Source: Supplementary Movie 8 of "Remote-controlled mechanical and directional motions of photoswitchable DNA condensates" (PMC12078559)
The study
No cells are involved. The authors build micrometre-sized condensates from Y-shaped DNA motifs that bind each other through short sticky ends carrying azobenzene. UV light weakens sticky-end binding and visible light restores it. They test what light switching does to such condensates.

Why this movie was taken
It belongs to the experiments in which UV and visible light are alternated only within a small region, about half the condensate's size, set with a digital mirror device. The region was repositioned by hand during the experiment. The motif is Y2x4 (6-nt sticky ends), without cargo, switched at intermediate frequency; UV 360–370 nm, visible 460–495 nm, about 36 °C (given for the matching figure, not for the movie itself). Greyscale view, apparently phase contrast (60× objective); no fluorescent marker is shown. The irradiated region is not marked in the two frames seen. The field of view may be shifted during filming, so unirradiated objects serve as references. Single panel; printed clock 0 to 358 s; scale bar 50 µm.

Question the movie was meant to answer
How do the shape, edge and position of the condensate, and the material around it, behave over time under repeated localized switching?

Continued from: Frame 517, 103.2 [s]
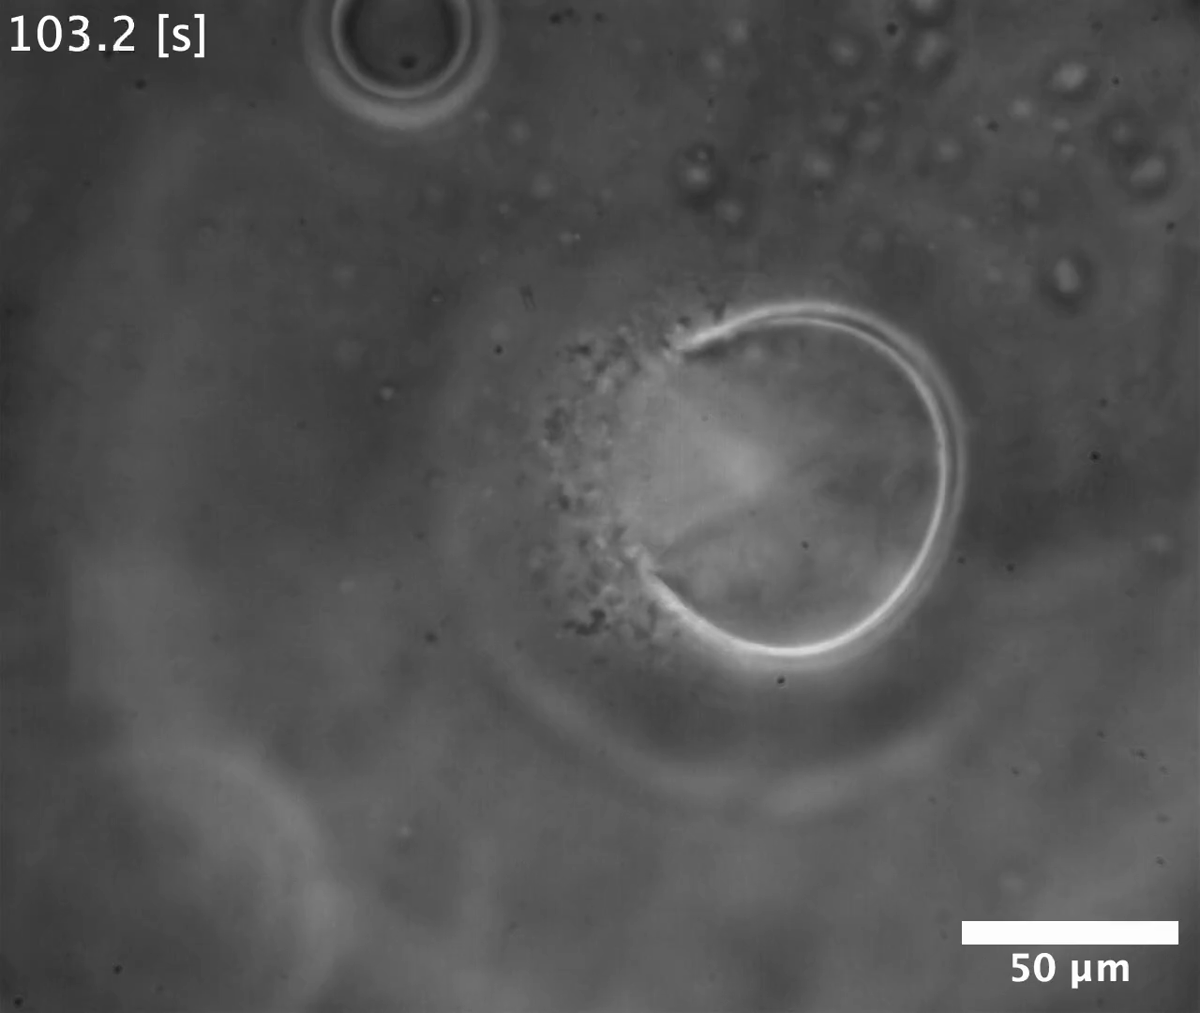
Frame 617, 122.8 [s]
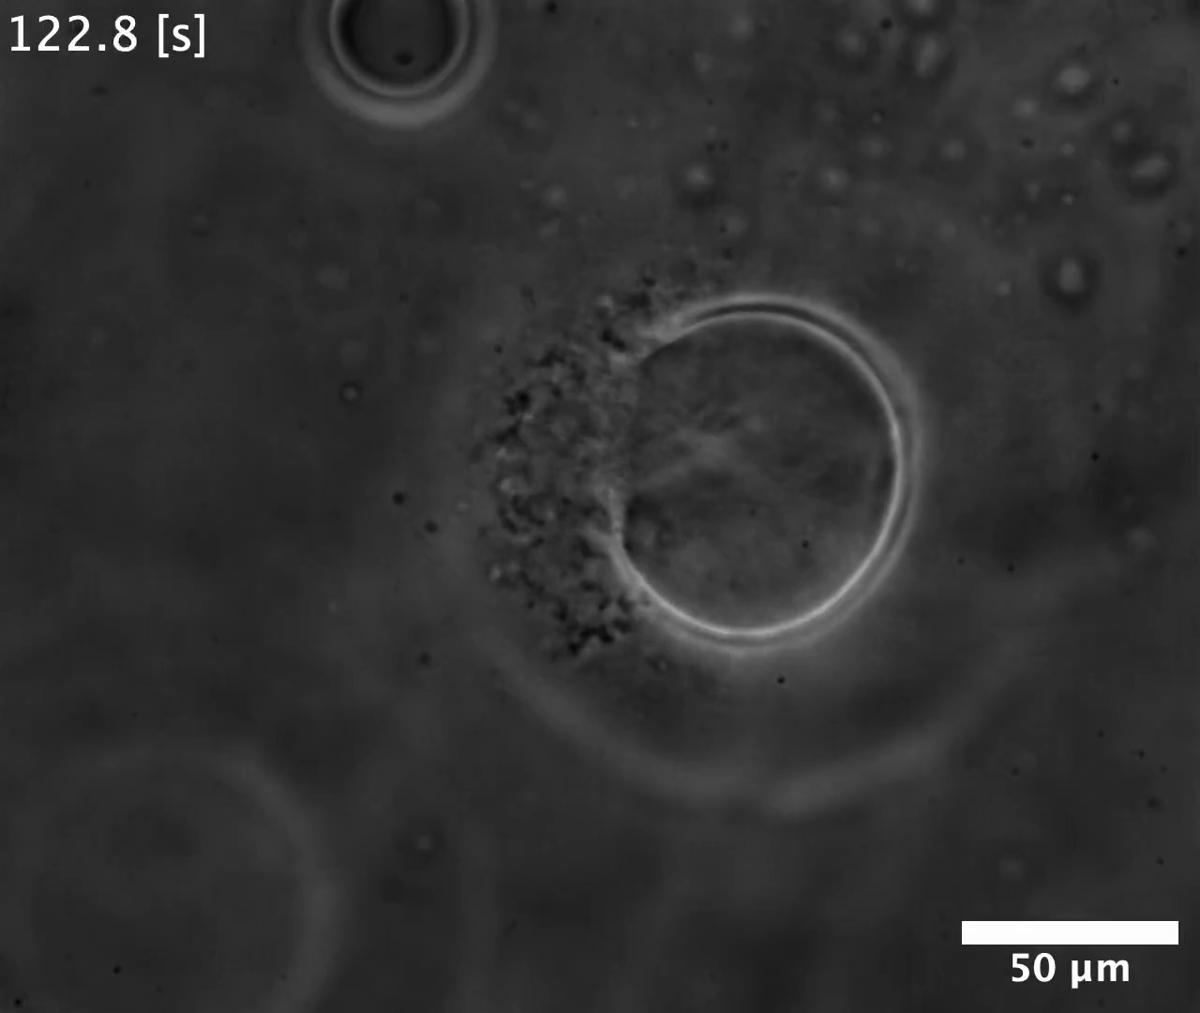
The condensate takes two more forward steps, both while its flank re-pairs. Relative to stationary particles, the far rim advances about 4–5 µm by 106.8 s, then slows to only 2–3 µm more by 113.2 s as a beaded wall forms across the gap. The flank reopens to about 50 µm by 116.4 s and the body stalls, then gains another 4 µm between 120.0 and 122.8 s as it narrows again. The total is about 11 µm, with no clear backward slip, so slipping is not an obligatory part of each cycle.

During reopening, grains nearest the flank largely disappear while an outer arc survives, probably because it receives less UV or contains slower-dissolving aggregates. The band then refills and its front moves ahead with the body. Streaks converging inside also sharpen during closure, consistent with inward tension or flow.

By 122.8 s the band is wider and the inner rim contour spans about 3 µm less, possibly reflecting DNA lost to grains, though the doubled rim leaves focus or tilt possible.

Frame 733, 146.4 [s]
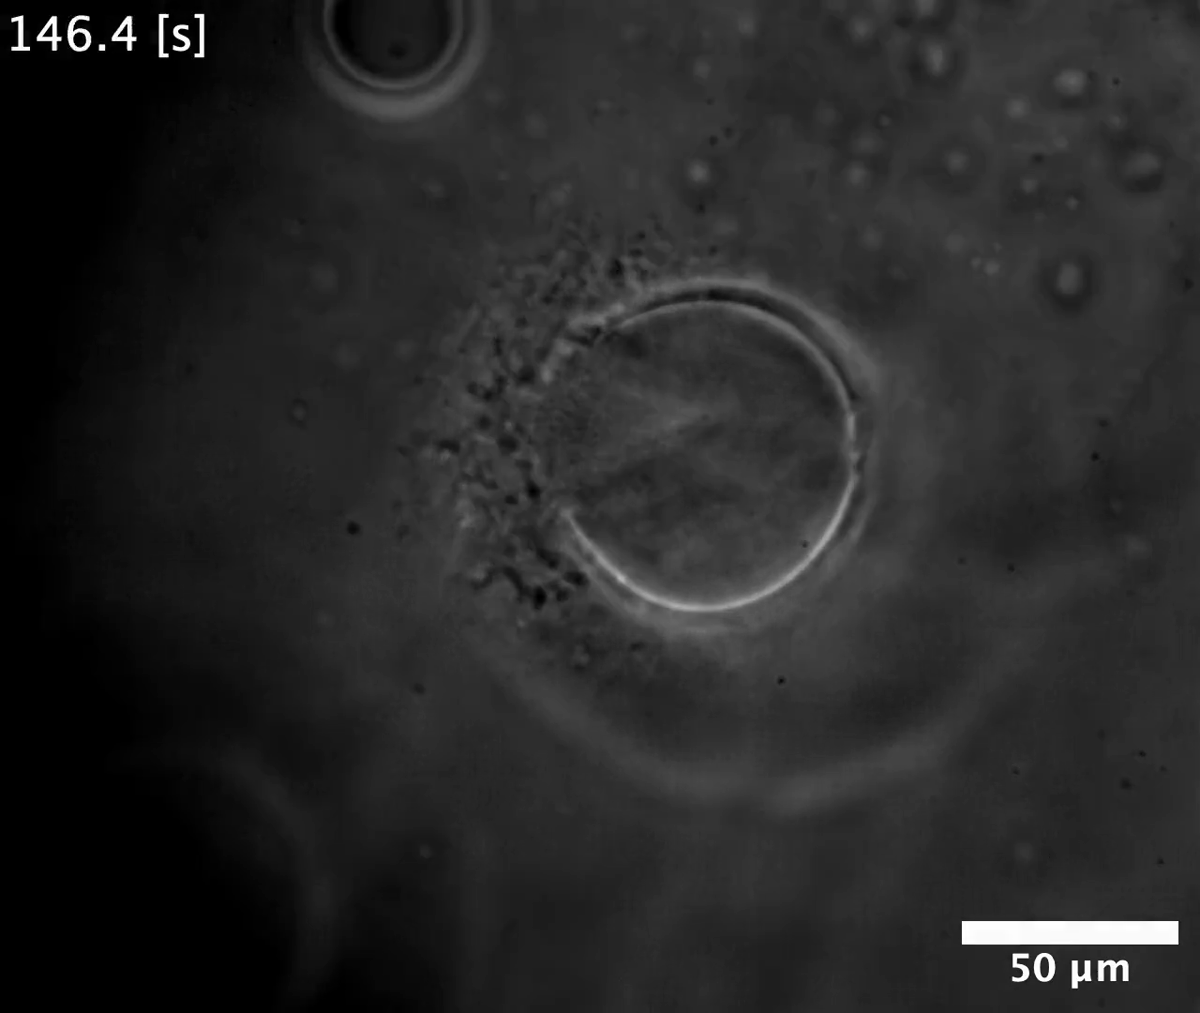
The condensate completes another two steps toward its switched flank, again coupled to re-pairing. The flank opens to about 54 µm by 130.8 s while the far rim barely moves. By 138.4 s the gap has narrowed to about 44 µm and the rim has advanced nearly 6 µm. Reopening brings a stall or about 1 µm of slip, then closure to roughly 32 µm adds another 4 µm. The total is about 10 µm, with a smaller sideways drift.

Streaks converge on a deep dark point at 138.4 s, fade during reopening and return at 146.4 s, so they track tightening. Grains near the mouth thin out, then refill. Free particles ahead of the front also shift about 11 µm outward, so the surrounding solution moves too, either pushed by the body or helping to carry it.

The far rim's contours separate further, possibly because part of the body lags on the glass, or because of tilt. The darkness is blocked viewing light.

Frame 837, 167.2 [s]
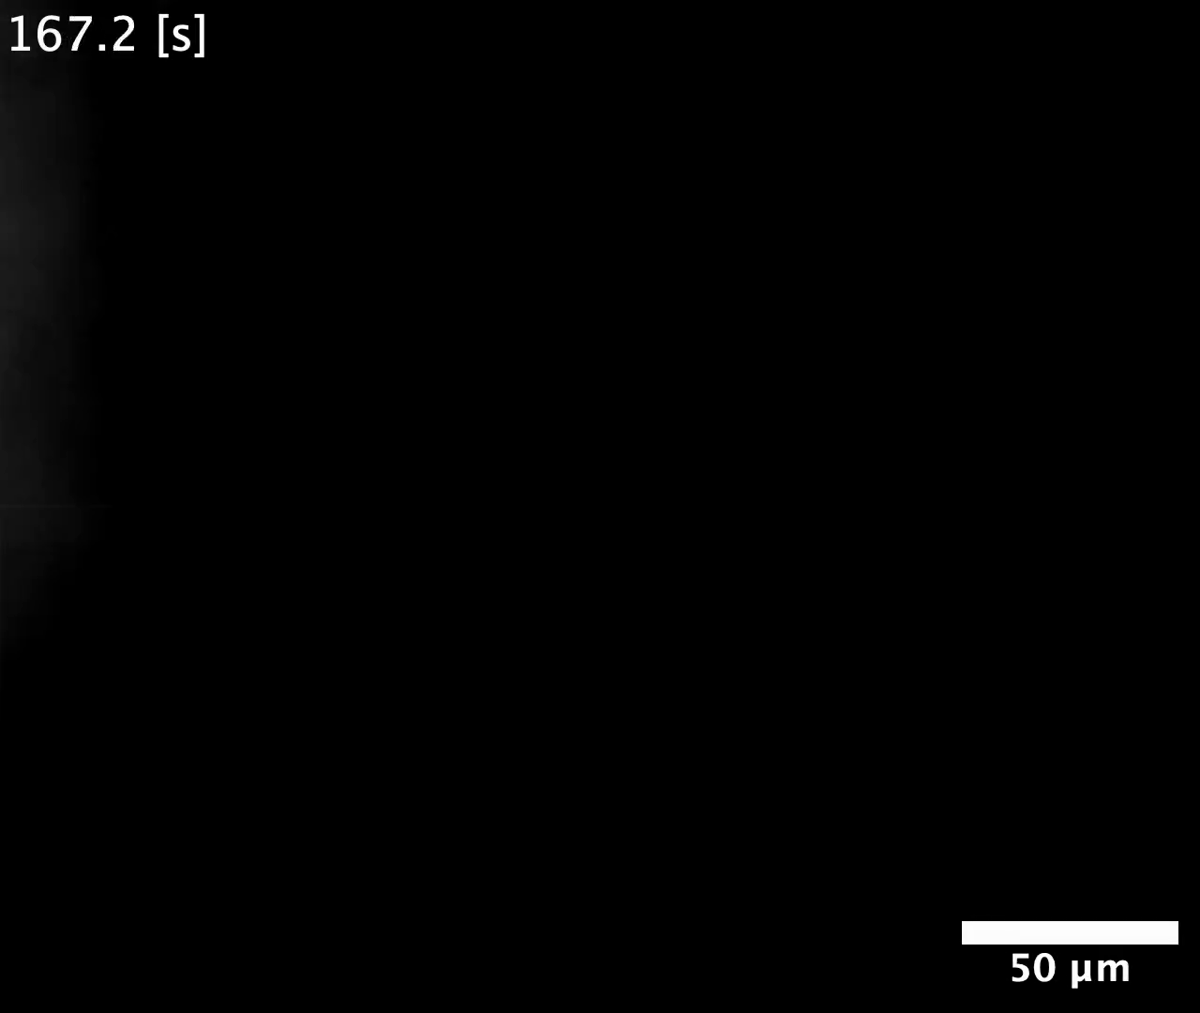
The condensate completes another loosening and re-pairing cycle and again advances mainly as its flank re-pairs. The broken ends part from about 30 µm to just over 50 µm between 150.0 and 153.6 s, while the far rim hardly moves against background particles. The opening then narrows to about 39 µm by 160.0 s as the rim moves about 5 µm forward, and progress slows to about 1 µm once narrowing stops. The total is about 8 µm. By 163.6 s the field has also shifted sideways, carrying the outer arc with it.

Grains at the mouth clear during opening, then return as finer grains, consistent with released DNA recondensing. Inward streaks vanish and return sharper. The rim opposite the mouth, slightly kinked before, flattens noticeably by 163.6 s. Tension carried through the intact network could pull this pole inward, although a local hold on the glass is also possible.

At 167.2 s viewing light is blocked, so the condensate's state is unknown.

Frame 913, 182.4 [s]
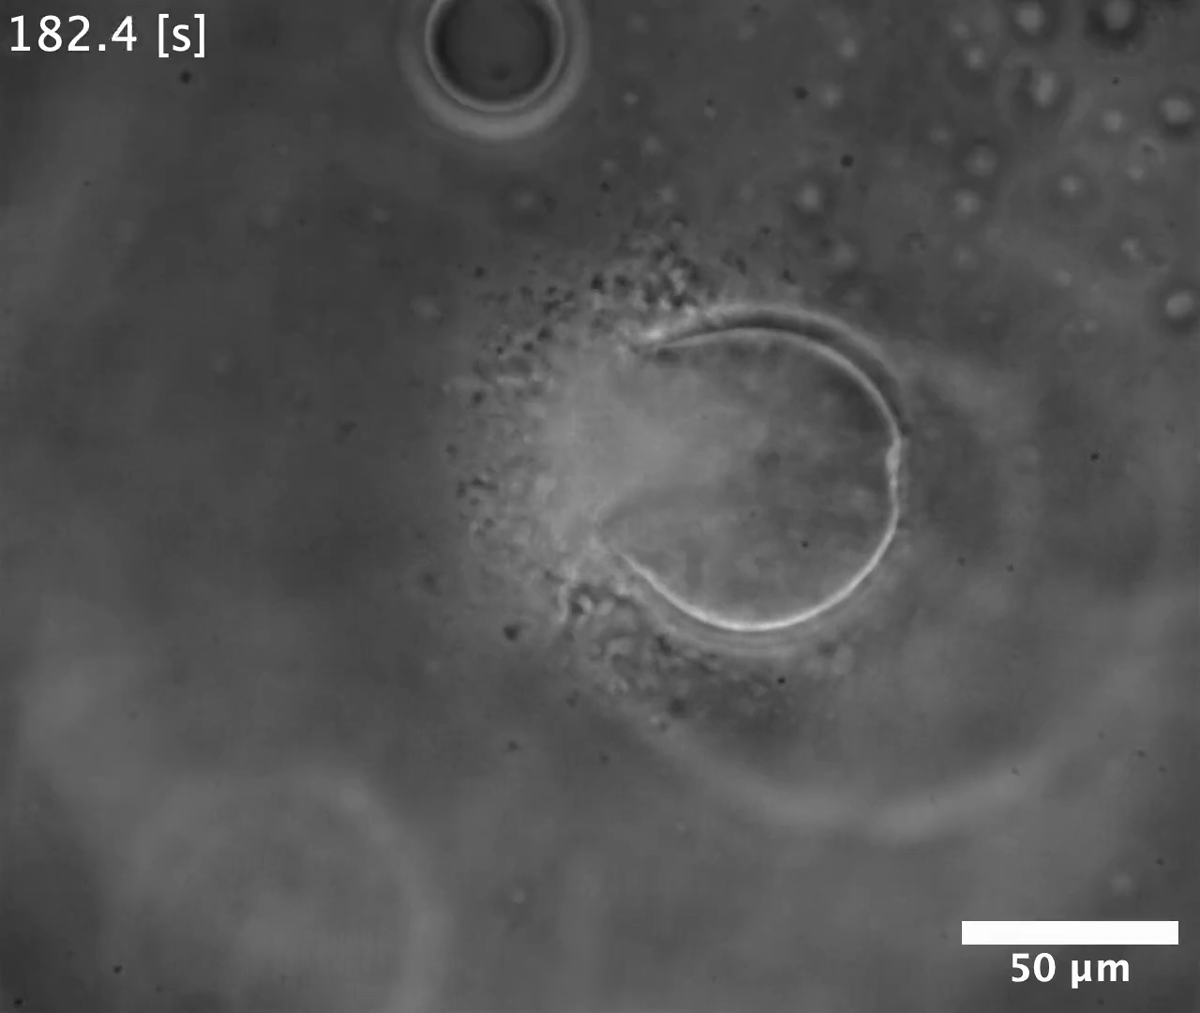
The condensate runs another re-pairing and loosening cycle, moving forward only in the first half. The flank had reopened to about 46 µm by 169.6 s; it then narrows to roughly 37 µm by 174.4 s while the far rim advances 6–7 µm against the stationary neighbouring droplet. Once the flank widens again, to about 49 µm by 182.4 s, the rim slips back by only 1–2 µm, so most of the step is kept.

During narrowing, grains refill the cleared mouth, streaks and the deep dark point sharpen, and one broken end flares into strands reaching toward the grains. Re-formed bonds probably link body and debris there. All of this then fades or clears, while an outer arc of grains survives. The opposite pole now carries a small thickened kink, perhaps network buckled by inward tension or a hold on the glass.

A bright haze over the mouth at 172.0 and 182.4 s comes and goes with a brightening of the whole field, so it is probably the visible switching light itself. The plume at 76.8 s was different: it was there before that flash and stayed after it, so it was a feature of the network.

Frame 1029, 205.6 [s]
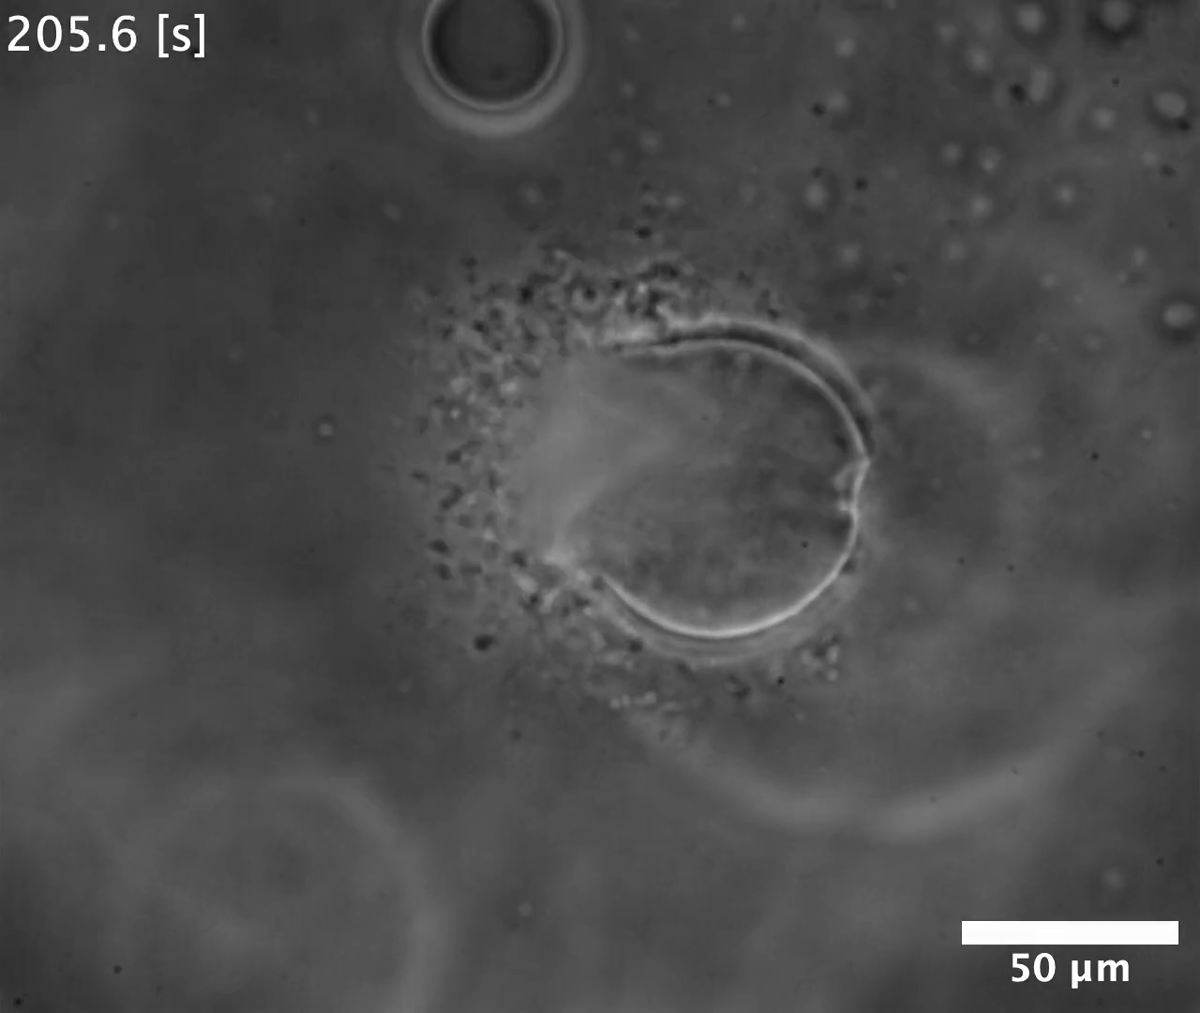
The condensate makes two more ratchet steps, totalling about 8–9 µm against the neighbouring droplet. It advances about 5 µm by 186.0 s as its flank narrows from roughly 49 to 36 µm, slips back 1–2 µm while the gap widens to about 40 µm, then gains about 5 µm as it closes to 30 µm at 198.0 s. The gap then opens to just over 50 µm and the body slips back about 1.5–2 µm, so each loosening gives up a small part of the gain. Streaks return with each closure, and at 198.0 s one runs deep into the body. The haze over the open mouth at 182.4 and 193.6 s precedes each narrowing, supporting visible switching light, which restores pairing, as its source.

The kink at the opposite pole deepens into an inward notch that persists when the flank loosens. The network there has probably been pulled in or buckled and relaxes slowly, though a hold on the glass remains possible. Leading grains advance with the body, while some beside its rear flank hardly move, so it slides past them and leaves debris trailing.

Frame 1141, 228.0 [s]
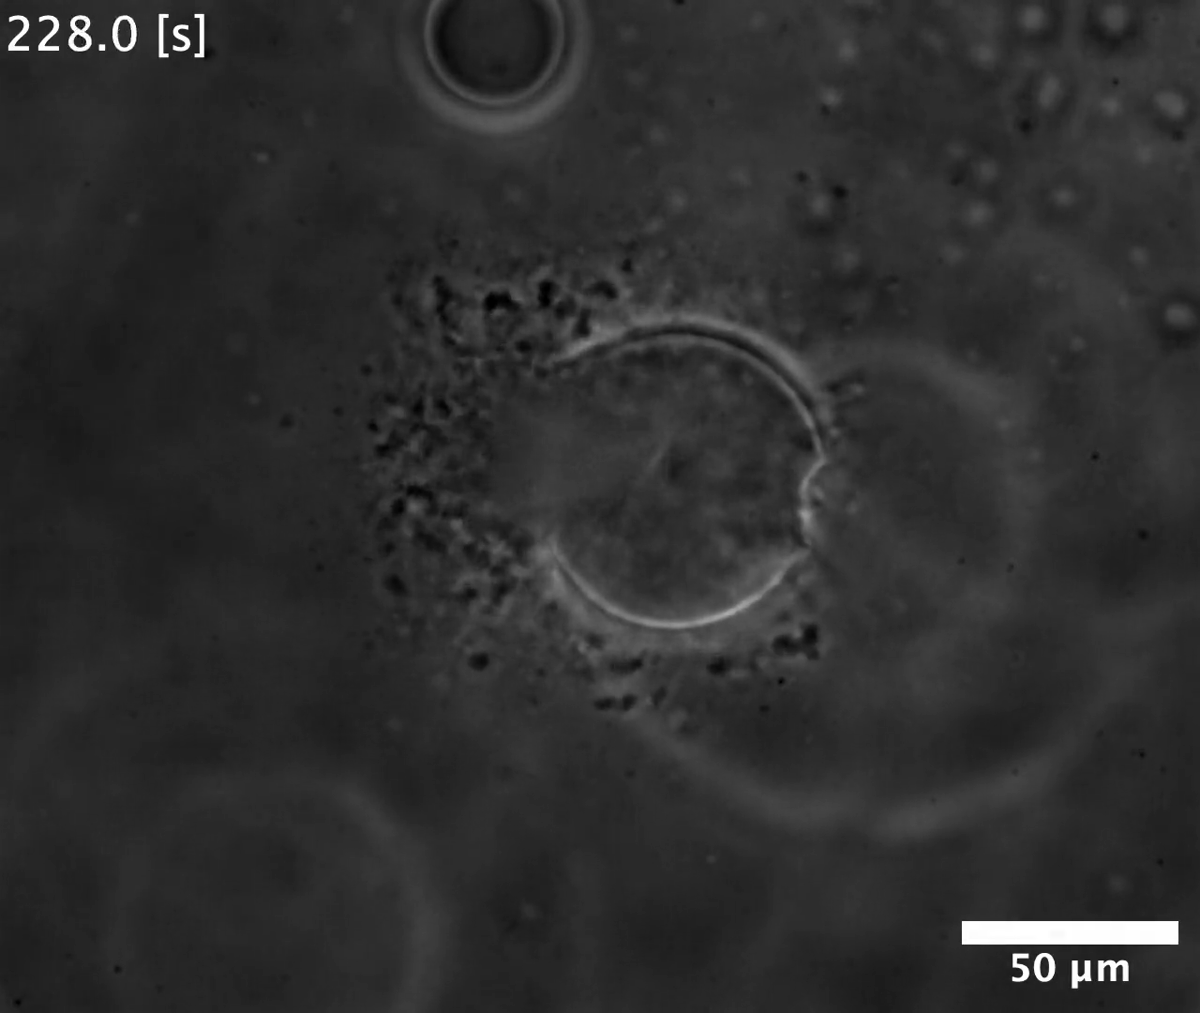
The condensate takes two more forward steps, about 10–11 µm in total against the neighbouring droplet, and its rear wall is now clearly buckling inward. The far rim gains about 4 µm by 209.2 s as the flank narrows from about 54 to 39 µm, then slows and stalls while it reopens to about 53 µm. It gains roughly 5 µm as the gap closes to 38 µm by 224.4 s, and little more as loosening begins again by 228.0 s. A streak from one broken end to a deep point appears with each closure and fades with each opening, as inward tension or flow would.

The notch opposite widens into a roughly 20 µm dent with sharp corners. Because this pole leads its shoulders, a hold on the glass at the notch itself now looks unlikely; inward pull is likelier, perhaps with the shoulders anchored. Dark specks outside one shoulder stay nearly put as the rim recedes. Even near closure, the body spans only about 63 µm along its travel axis, against about 70–73 µm at 76.8 s, so DNA has probably been lost to the coarsening grains, although the incomplete front and dent contribute.

